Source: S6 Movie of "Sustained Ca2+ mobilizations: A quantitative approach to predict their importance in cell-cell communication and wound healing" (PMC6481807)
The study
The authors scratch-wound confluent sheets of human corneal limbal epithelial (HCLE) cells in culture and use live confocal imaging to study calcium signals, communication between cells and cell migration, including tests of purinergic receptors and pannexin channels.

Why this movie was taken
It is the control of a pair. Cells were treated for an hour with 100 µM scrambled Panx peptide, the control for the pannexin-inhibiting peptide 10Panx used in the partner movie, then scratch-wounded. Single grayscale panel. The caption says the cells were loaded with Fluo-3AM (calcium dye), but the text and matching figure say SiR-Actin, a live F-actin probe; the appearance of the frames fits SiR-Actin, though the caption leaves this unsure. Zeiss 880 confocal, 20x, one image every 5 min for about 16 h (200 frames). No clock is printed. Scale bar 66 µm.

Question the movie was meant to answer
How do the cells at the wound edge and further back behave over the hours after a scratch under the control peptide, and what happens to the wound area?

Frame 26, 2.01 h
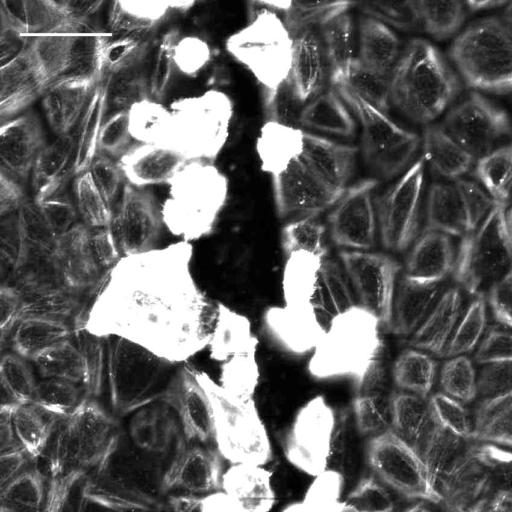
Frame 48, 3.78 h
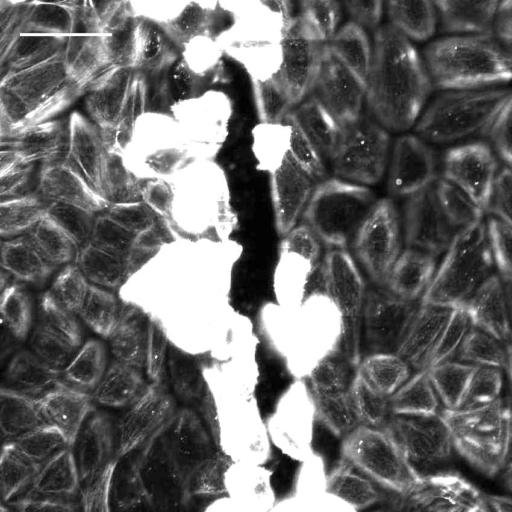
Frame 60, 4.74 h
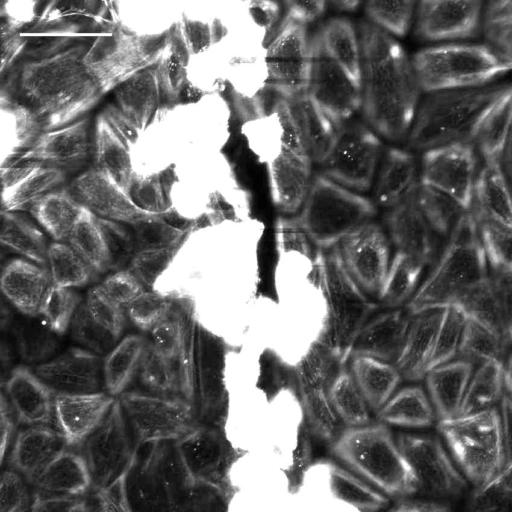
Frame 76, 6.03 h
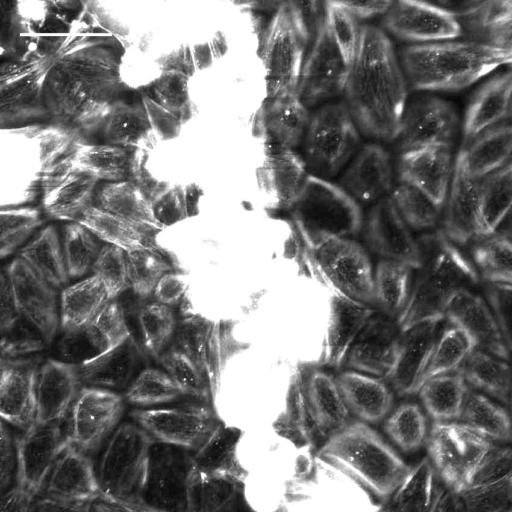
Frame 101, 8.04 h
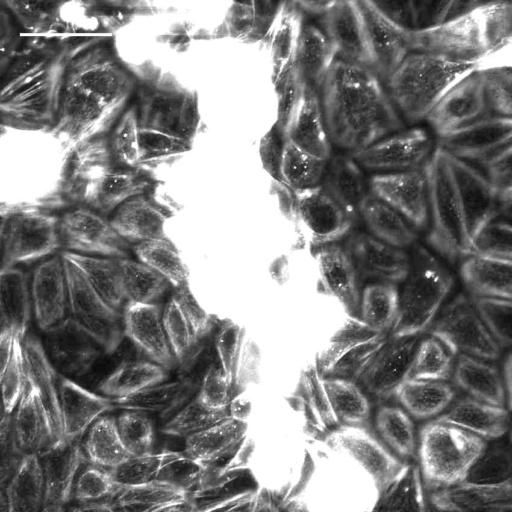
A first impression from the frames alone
Probably dead edge cells are carried into the wound as a plug by the living sheet, and touch before living edges do. Seen: saturated margin cells stall until about 2 h, then are carried inward largely intact while followers fill in behind. They touch at about 4.3 h and make up most of the visible closure. Known: scratch debris is usually treated as something washed away or as an obstacle. Inference: followers can push or crawl under attached dead cells, so the force for closure may come from rows behind the margin rather than leaders, and dark-gap area would misreport living closure. This also weakens the movie as a baseline for 10Panx.

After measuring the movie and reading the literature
Living cells carry probably dead edge cells inward
After a scratch, many bright, probably dead cells stuck at the wound rim stay still for one and a half to four hours while living cells behind them already move, and most are then carried into the wound, where their faces are counted as part of the closing edge.

No death dye, z-stack or traction map exists for these movies, so whether the bright rim cells are dead, and who exerts force on them, is untested. What can be counted is their motion.

In the control movie rim cells brighten to saturation and collapse within about an hour, and the dark gap first grows to about 117%. I tracked 12 bright bodies. Ten moved at least 4 px inward by about 4 h and eight at least 10 px; one chain body barely moved and one moved 7 px outward. The stall is real but not uniform: all five right bodies start at 1.7-1.85 h, the left movers between 2.3 and 4.1 h. In the 10Panx movie all ten bodies tracked also stalled and then drifted inward, starting at 1.5-3.6 h.

Living tissue behind started first in all 20 movers. Because my body criterion is slower than my tissue criterion, only 17 of 20 are safe. The clearest case is the largest left body: fixed to about 1 px until 2.1 h while tissue behind it already moved at up to 56 px/h, then travelling at about 30 px/h and narrowing as followers closed on it. Fixed dots exclude stage drift.

In the unsaturated 10Panx movie bright bodies keep a frozen texture (0.91-1.00 against a living median of 0.77, with overlap). Death is the best reading, passive transport likely. Order of motion does not show that rows further back push; cells overlapping the large body at f54-f60 and strands between bodies in S5 fit crawling beneath or around.

Two claims of the first reading fail. Bright edges make about half of the closure, not most (left 73%, right 33%), and bright-bright rows close latest, median 4.98 h against 4.10 h for dim-dim; the 4.3 h touch is one early contact. On the right, dim margin cells face the gap with their own actin line. The late 'plug' is largely saturation, and no such plug forms in S5. One field each says nothing about the peptide.

Fig 8A outlines of these fields follow the dark gap, and its control curve ends when mine does, so bright faces are scored as wound edge; the passages I found do not discuss this. Latent death in scratch wounds is known (PMC3167843). What remains new is modest: probably dead rim bodies, followed singly, are carried inward after their followers start, and are counted as healing. A death dye with z-stacks, and washed against unwashed margins, would decide it.

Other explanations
Living neighbours crawl under or around and drag the bodies, about 45% as main mechanism (still passive transport). For: living cells overlap the large body at f54-f60, strands thread between bodies in S5, filaments stream past a static body. Against: rear faces advance as followers arrive and the large body narrows. || Hypercontracted living cells, about 15%. For: contraction at f4-f12, and the upper left body's 7 px outward shift. Against: no protrusion seen, frozen texture, followers first. || Order of motion is only a threshold effect (4 px of body against 10 px/h of tissue). Cannot be excluded for 3 of 20 movers; 17 of 20 lead by more than 0.5 h. || Near-slow gradient comes from dead material in the nearest measurement blocks: possible for the nearest columns; far-versus-middle differences remain. || Stage drift or medium flow, under 3%: fixed dots, opposite motion of the two sides. || Saturation and glow: explains much of the late merged plug (white area still 22% at 16 h), not the 2-4 h motion.

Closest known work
Nearest: PMC3167843 (Murrell 2011; passages opened). Its Fig S2 legend reports latent death over 0-5 h in a classical scratch by live/dead stain, and its abstract and discussion report rear cells moving more in a scratch than after damage-free denudation. What is left as new: rim bodies tracked one by one, stalled, then displaced inward after the followers start, and their faces included in the closure outline. Also differs: its peroxide-made apoptotic border inhibited migration. || PMC7723264 (passages opened): keratinocytes bypass immobile hair follicles in mouse skin; the obstacle is not carried. || PMC10514857 (passages opened): debris washed off several times before a scratch assay. || PMC8064576 (passages opened): scratch versus barrier removal in endothelium; no carried rim found. || PMC8295002 (passages opened): same topic follow-up; nothing on dead rim cells found. || PMC13404738 (search abstract only, not opened): bulk compressive stress closes gaps; no dead rim.

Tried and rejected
Uniform stall to 2 h: right bodies start at 1.69-1.85 h. All bodies carried inward: 10 of 12, one outward. Bright edges make most of the closure: about 50%. Bright-bright contact comes first: by row it is latest. Short-window edge-displacement comparison by class: bright and dim edges moved by similar medians on each side, for example right 7 versus 5 px at f26-f42, so bright bodies are neither faster nor slower than dim edges. Stage drift (two of four chosen dots gave no usable dot). Single-row width tracks break when runs merge; unused after about f54. Closure of living edges alone: not measurable under the saturated seam. Dead-versus-living texture in the main movie: spoiled by saturation. A 10Panx effect: not inferred from one field each. Nine literature searches found no direct report; open titles and abstracts only.

